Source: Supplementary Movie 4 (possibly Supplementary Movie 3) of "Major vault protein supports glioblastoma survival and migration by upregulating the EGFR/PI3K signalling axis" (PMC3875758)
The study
Major vault protein (MVP) forms the outer shell of vaults, large and abundant ribonucleoprotein particles. The authors raise or lower MVP in cultured human glioblastoma cells and test what this does to cell behaviour and to growth factor signalling, including the response to epidermal growth factor (EGF).

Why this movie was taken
It is one of a pair following vault particles in living glioblastoma cells in connection with EGF stimulation and serum starvation. Green is EGFP fused to MVP, imaged with a FITC filter and a 20x objective; there is no other marker. Single panel. The printed clock runs from 0 to 2 h 52 min over rounds 1 to 87, which works out at 2 min per round. Scale bar 10 µm. Unsure: the exact cell line, whether this file is the starved or serum-fed condition, and whether or when EGF was added.

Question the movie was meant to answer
Where is tagged MVP in the cells, and does its distribution change over time under the condition filmed?

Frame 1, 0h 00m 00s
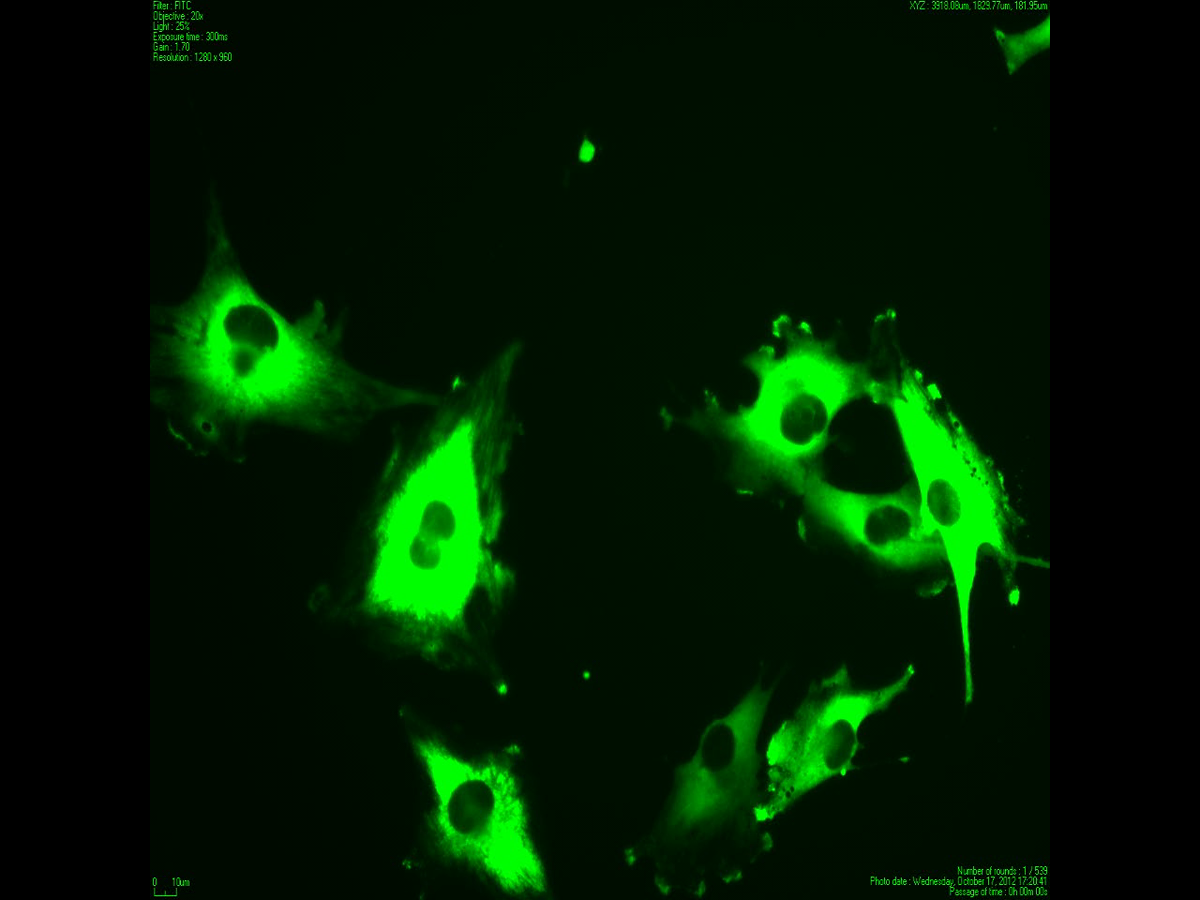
These glioblastoma cells carry MVP fused to EGFP. In other work, 78 MVP copies form the shell of each vault, a hollow particle about 70 nm long. Single vaults are below the resolution here, so the signal reports pooled tagged MVP, and nothing in the image separates assembled vaults from free protein. Vaults have been proposed to scaffold signalling proteins, including ones downstream of the EGF receptor, which also drives membrane ruffling and migration. The movie can therefore ask whether MVP relocates as the cells change behaviour.

At the start, the cells are spread and attached, and MVP is overwhelmingly cytoplasmic. Nuclei stand out as dark ovals, as expected for particles too large to pass intact through nuclear pores; their faint haze may come from cytoplasm above and below. One cell has two touching nuclei, or one deeply lobed nucleus. Expression varies widely between neighbours, as is usual for an introduced construct. Signal is densest around the nucleus, where saturation hides any fine pattern, and thins into streaks in flatter outer cytoplasm.

MVP also appears in bright patches at protrusion tips and margins, probably ruffles. These could be true enrichment or simply thick, folded cytoplasm; without a volume marker the frame cannot decide. Small dark holes beside some margins may be vacuoles or macropinosomes.

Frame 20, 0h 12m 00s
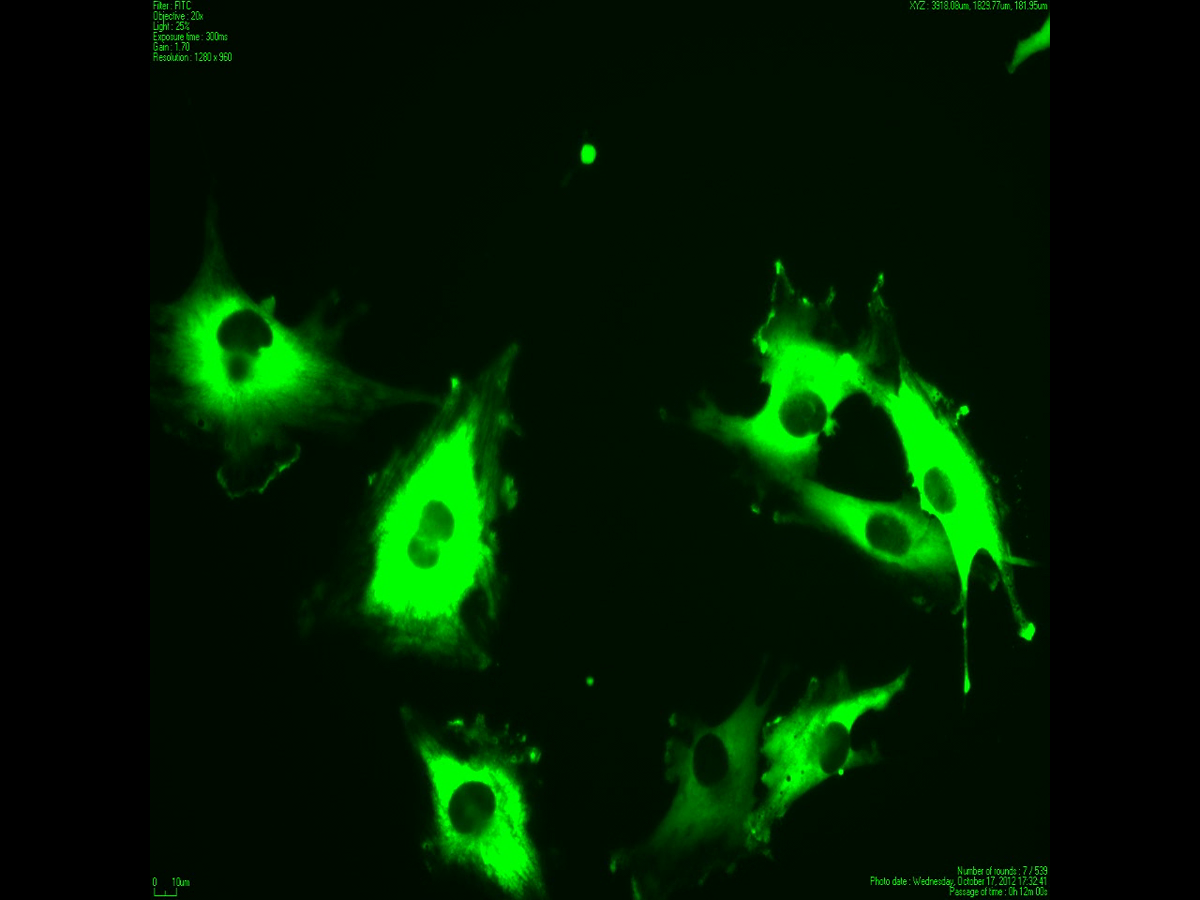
The cells are actively remodelling their edges, and MVP goes with the moving cytoplasm while its overall layout stays the same: dense around the nucleus, with nuclei still dark. The uppermost cell of the cluster turns its ruffled margin into a spiky fan reaching about 20 µm further out, and the cell at the far left pushes out a new lamella by roughly 14 µm. Advances of 1–2 µm/min fit actin-driven protrusion.

Both new lamellae are dim behind a bright MVP rim, and older marginal patches fade as new ones form. This supports the ruffle reading, although a rim could still be folded membrane over thicker cytoplasm. Turnover in minutes points to existing protein being redistributed, not new synthesis.

The cluster's elongated cell thins and beads its long tail, probably under contractile tension, while a neighbouring bulb-tipped process lengthens. The dark holes along its outer margin largely vanish, as transient macropinosomes might. None of this shows whether EGF is present.

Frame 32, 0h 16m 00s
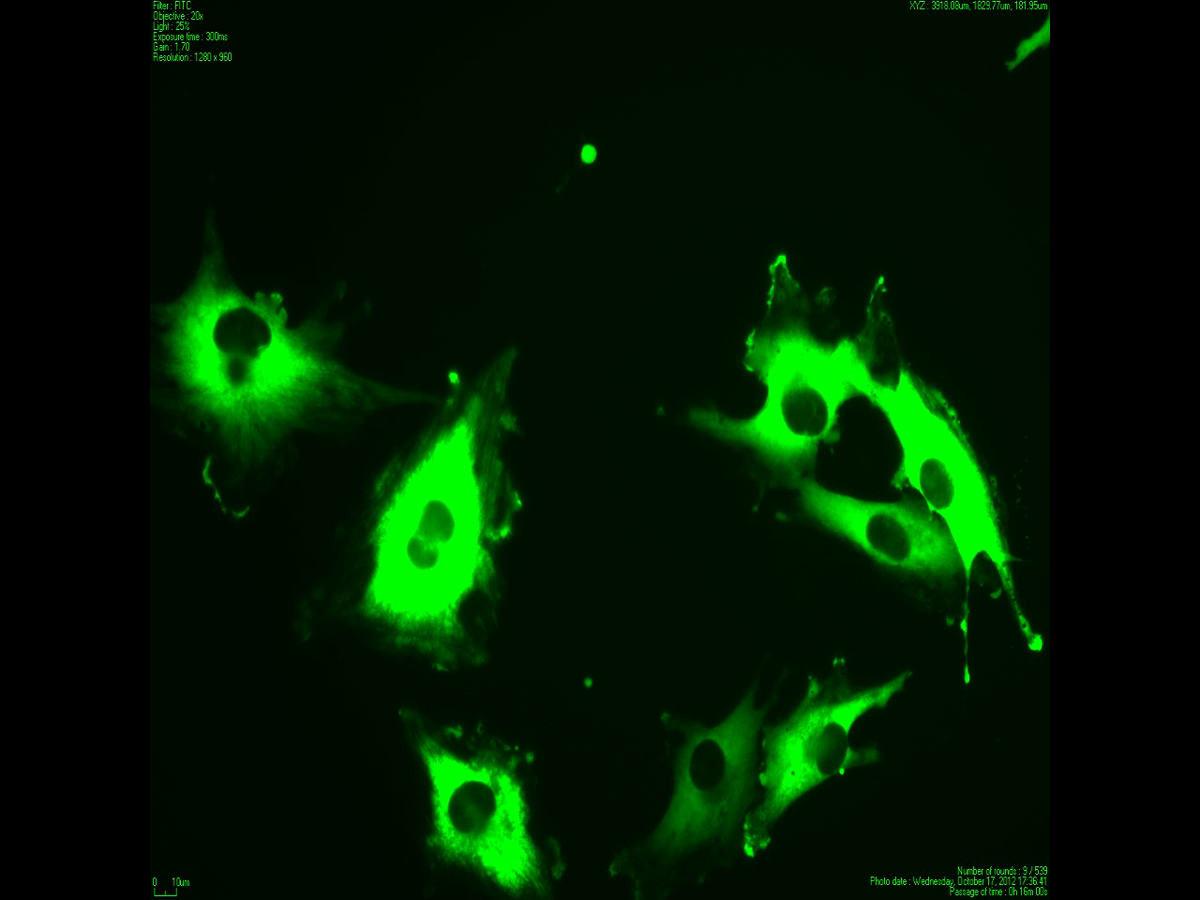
The cells keep replacing their edges locally rather than moving as a whole, and MVP stays cytoplasmic, with nuclei still dark. In the far-left cell, half of the MVP-bright lamellar rim disappears while the rest lies roughly 6 µm further out. Rounded lobes form beside its nucleus, either ruffles or small blebs. The uppermost cell consolidates its spiky fan into a smoother, rimmed point and loses a neighbouring spike. One part of an edge advancing while another collapses suggests locally controlled actin assembly, and MVP brightness follows those sites.

The elongated cell retracts its thin tail by about 3 µm as a bead swells along it, consistent with contraction squeezing cytoplasm into the shaft. Its bulb-tipped process extends about 6 µm, and new lobes reach toward the adjacent cell. The brighter cell of the lower pair loses marginal patches facing its neighbour but gains one at its lower tip. These opposing, asynchronous changes give no sign of a shared, EGF-like response over this interval.

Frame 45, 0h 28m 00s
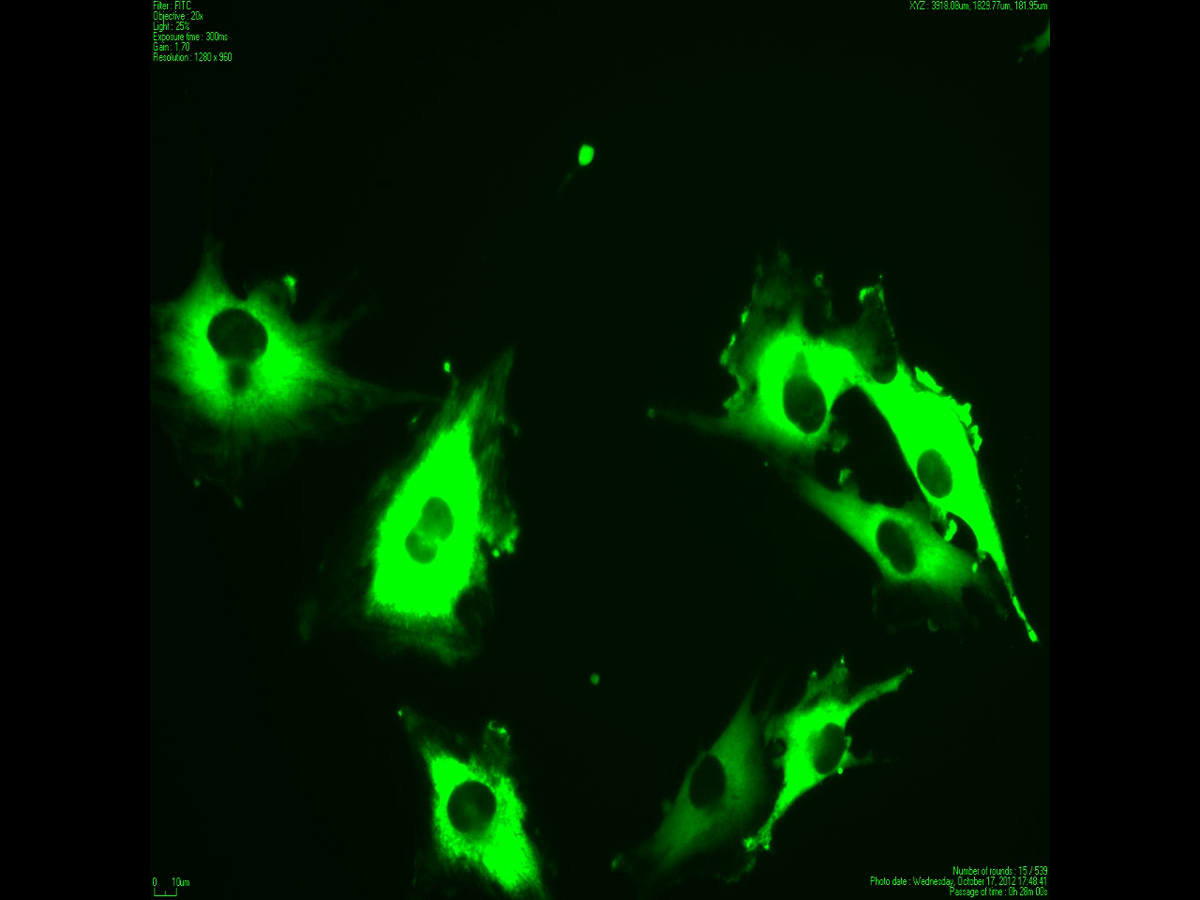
The elongated cell has let go of its rear tail, and the cytoplasm is being pulled back into the body. The tail holds until about 20 min, then shortens by roughly 20 µm in 4 min and is gone by 28 min. At about 5 µm/min, that is several times faster than the earlier protrusions, as expected when adhesions fail under actomyosin tension. Its other process loses its bulb and draws back slightly. Large MVP-bright lobes then appear along its outer margin, between 24 and 28 min. Released membrane and tension may have fed this ruffling, since tail retraction triggers protrusion in other fibroblast-like cells, but here the link is only timing.

The dimmer cell beneath spreads a broad lamella whose MVP stays faint, supporting thickness as a major source of brightness. The uppermost cell swaps its pointed fan for ruffles along its side. The far-left cell loses its lamellar rim but raises a curled ruffle beside its nucleus, so the cells still lack a shared response. MVP remains cytoplasmic, with no visible nuclear entry.

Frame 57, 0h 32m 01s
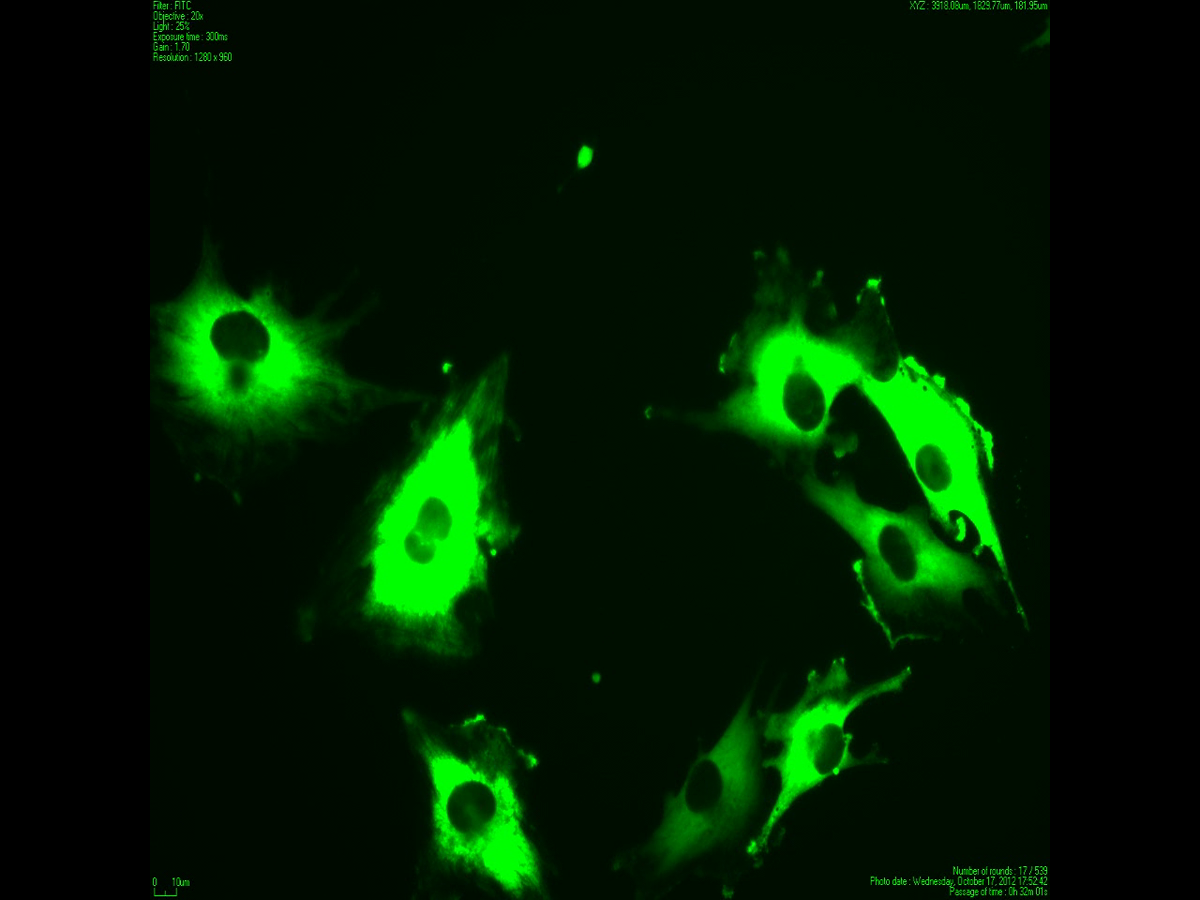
The cells are still trading one protrusion for another, and three of them now build MVP-bright edges. The dimmer cell beneath the elongated cell pushes its lamella out roughly 7 µm and gains a thin bright rim where the margin was faint. The lamella behind stays dim, so MVP brightness marks the edge itself, probably membrane and cytoplasm folding up as a ruffle, though true enrichment is still possible. The cell at the lower left replaces a compact patch with a broad rimmed fan.

In the elongated cell, the lobes merge into a more continuous rim and small dark holes reappear just inside it. Their return alongside ruffling favours macropinosomes, which form when ruffles close over fluid, but gaps between folds would look similar. Its remaining lower process loses its thick tip and shortens about 5 µm.

Meanwhile the uppermost cell loses most of its side ruffles, and the far-left and two-nucleus cells lose marginal patches. Protrusion therefore remains cell by cell, while MVP stays cytoplasmic.

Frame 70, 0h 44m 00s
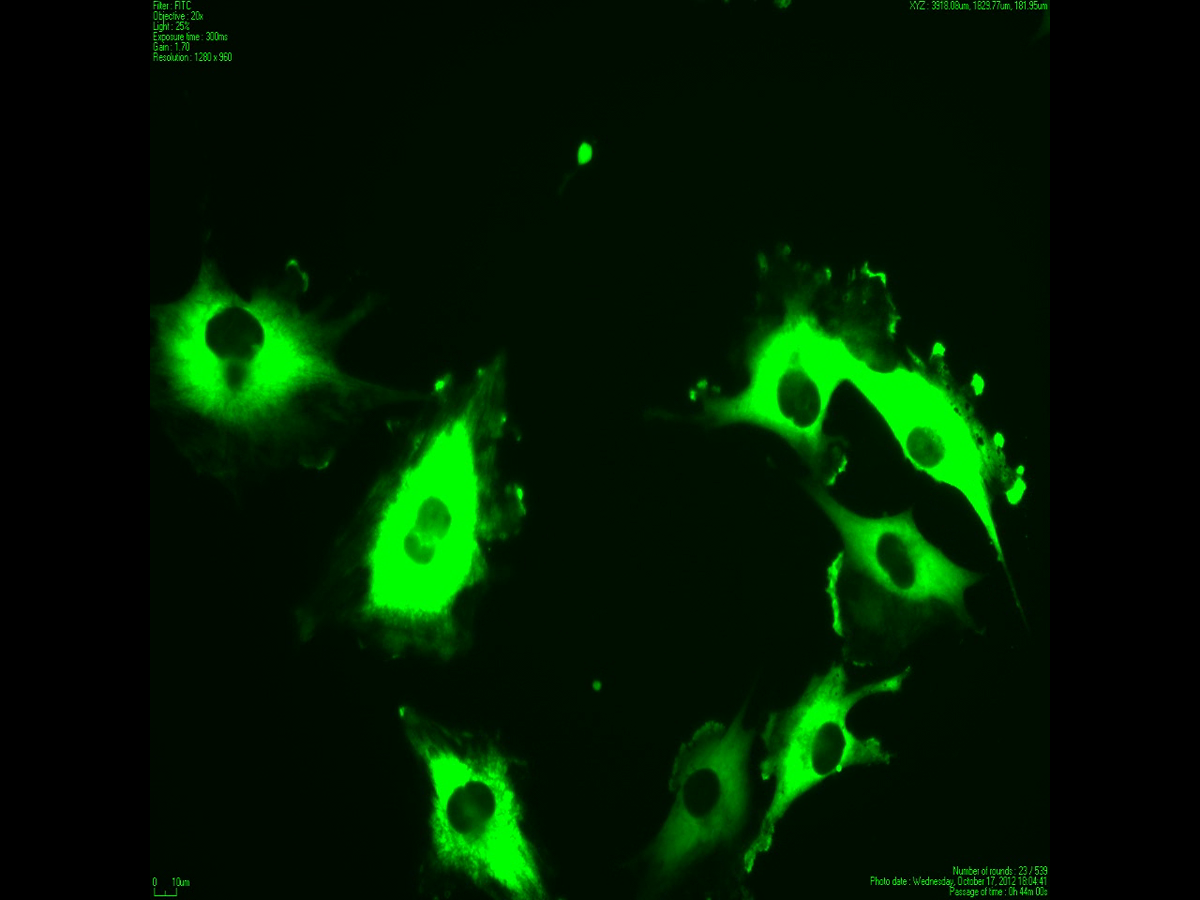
The elongated cell is shifting its activity to its outer flank. It absorbs the curled lobes facing its dimmer neighbour by about 40 min, leaving that side smooth, while its nucleus shifts roughly 8 µm toward the uppermost cell. Its outer rim breaks into separate MVP-bright lobes that move 10–15 µm out, over a dim zone dotted with dark holes. Actin probably drives the spread of a thin lamella whose edge is folded, so some holes may be thin gaps rather than macropinosomes.

The dimmer cell advances one lamellar flank about 10 µm but loses most of its lower rim beside the neighbouring cell's processes. Contact inhibition could explain this, though touching is not resolved.

New ruffles also appear on the far-left cell, the dimmer cell of the lower pair and the uppermost cell's former tapered process, while the lower-left cell's fan collapses. More cells are ruffling, but staggered onsets and this loss argue against one synchronous trigger. MVP remains cytoplasmic.

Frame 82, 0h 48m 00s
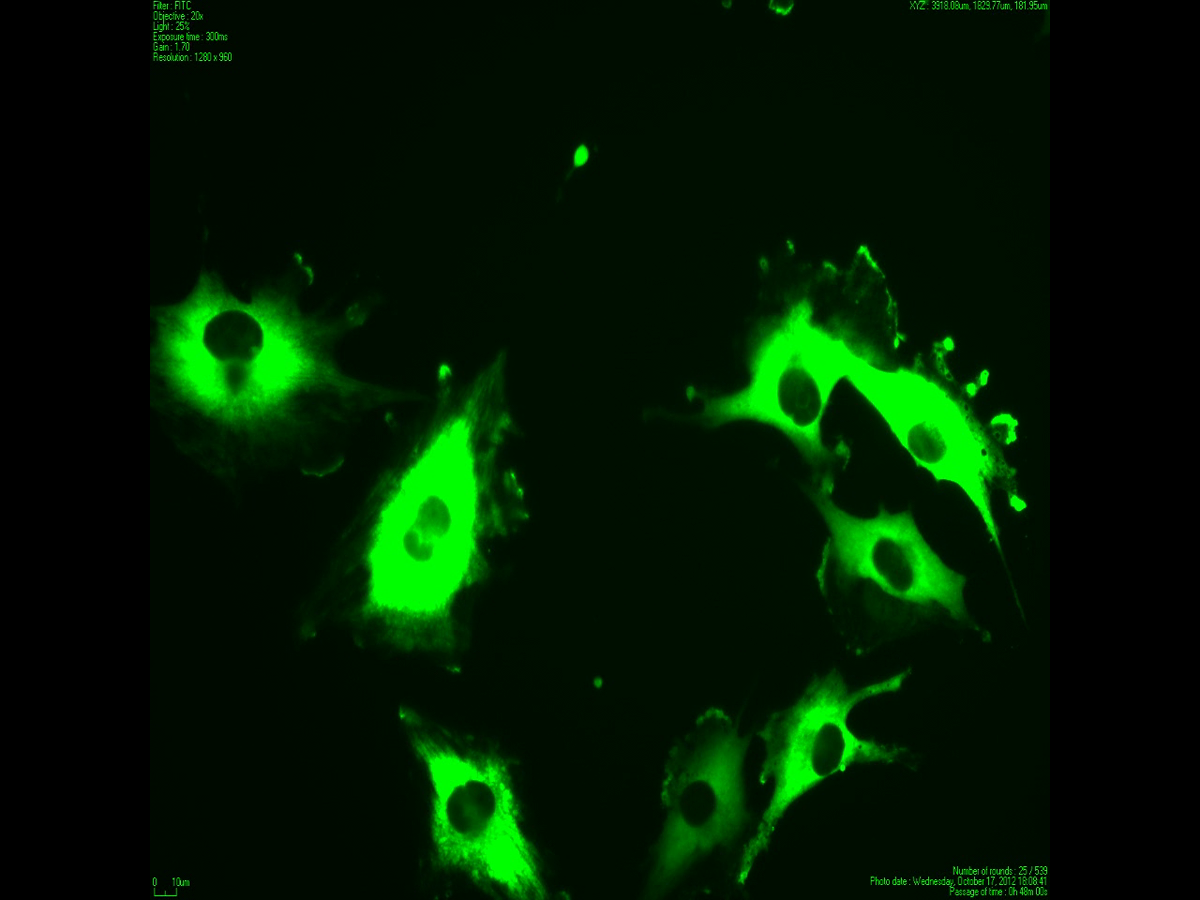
The dimmer cell beneath the elongated cell relaxes its ruffling without withdrawing its lamella. Its thick MVP rim thins to a faint, broken line, while the upper part of that flank lies about 3 µm further out. The folded edge has probably flattened into a spreading one, returning MVP-bearing cytoplasm to the lamella, although loss of a local enrichment would look similar. Because this flank faces open space, contact inhibition alone cannot explain the cell's fading rims.

The elongated cell does the opposite: a large lobe curls into a nearly closed ring beyond its outer flank, and a round dark hole sharpens nearby. Such curling could precede macropinosome closure, but no closure or inward movement is resolved. The uppermost cell extends a finely rimmed fan about 5 µm while its ruffle facing the dimmer cell fades. The brighter cell of the lower pair makes the longest advance, pushing a dim side process out about 12 µm in 4 min as its lower tip lengthens slightly and narrows. Edge dynamics therefore stay local, and MVP remains cytoplasmic.

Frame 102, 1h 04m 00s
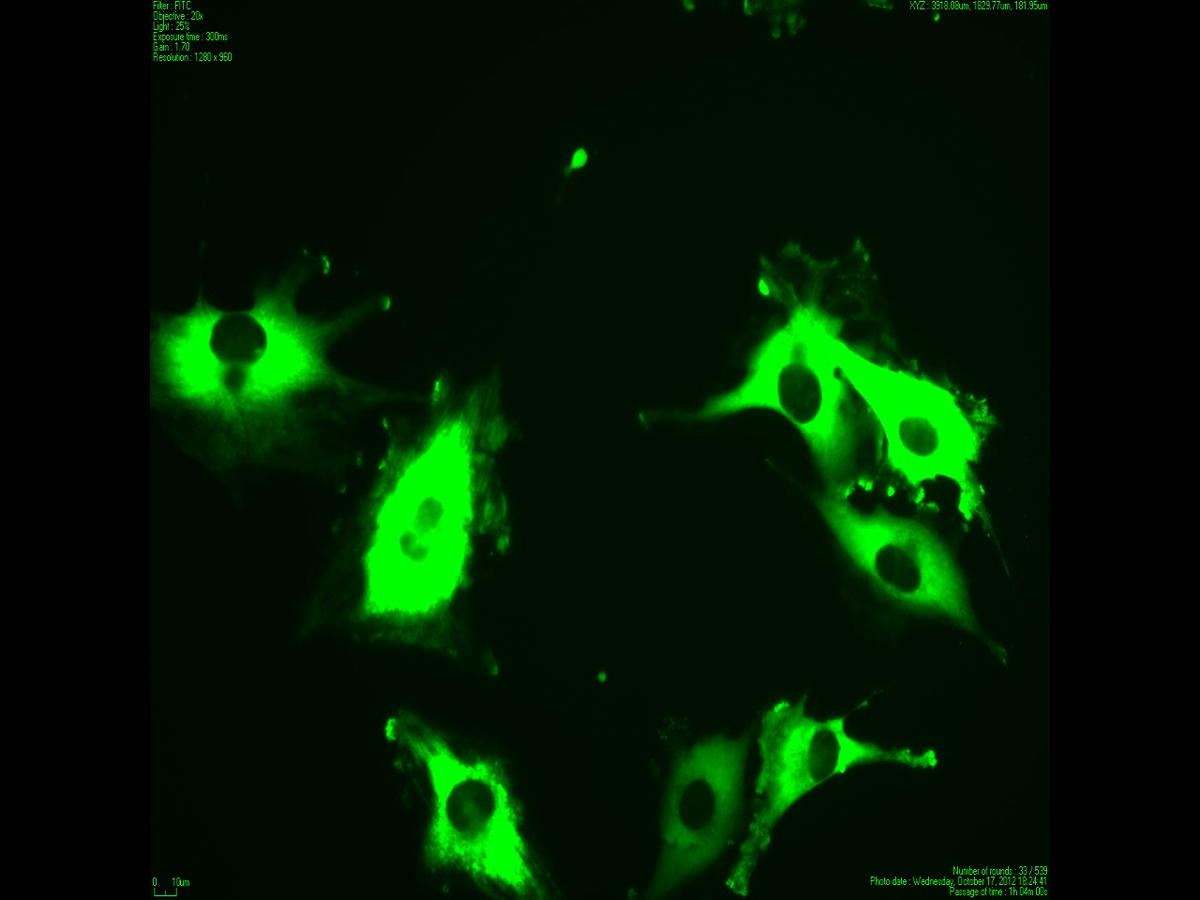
The cells of the cluster turn their protrusion inward, toward one another, so contact inhibition does not dominate here. The elongated cell shrinks its outer lobes while its inner flank, smooth at 48 min, bulges by 56 min. The uppermost cell ruffles into the same gap and fills part of it with dim lamella. By 60 min a row of MVP-bright lobes spans the space above the dimmer cell, though which cell owns each lobe is unclear. Actin assembly has probably shifted to these flanks, by a shared local cue or by chance.

The dimmer cell raises a transient ruffle toward this gap from 52 min while its opposite lamella collapses. The rim fading I read as flattening was therefore probably early withdrawal. As its lower process reaches about 12 µm further, the cell becomes spindle-shaped.

In the two-nucleus cell, a bright patch creeps across the larger nucleus from 52 min, and about a quarter of the dark nuclear area is hidden by 64 min. A front that moves across, rather than an even brightening, suggests cytoplasm sliding over or under the nucleus more than MVP entry.

In the lower pair, the brighter cell thins and beads its upper process between 60 and 64 min, while its neighbour loses its ruffles. MVP follows these moving edges.

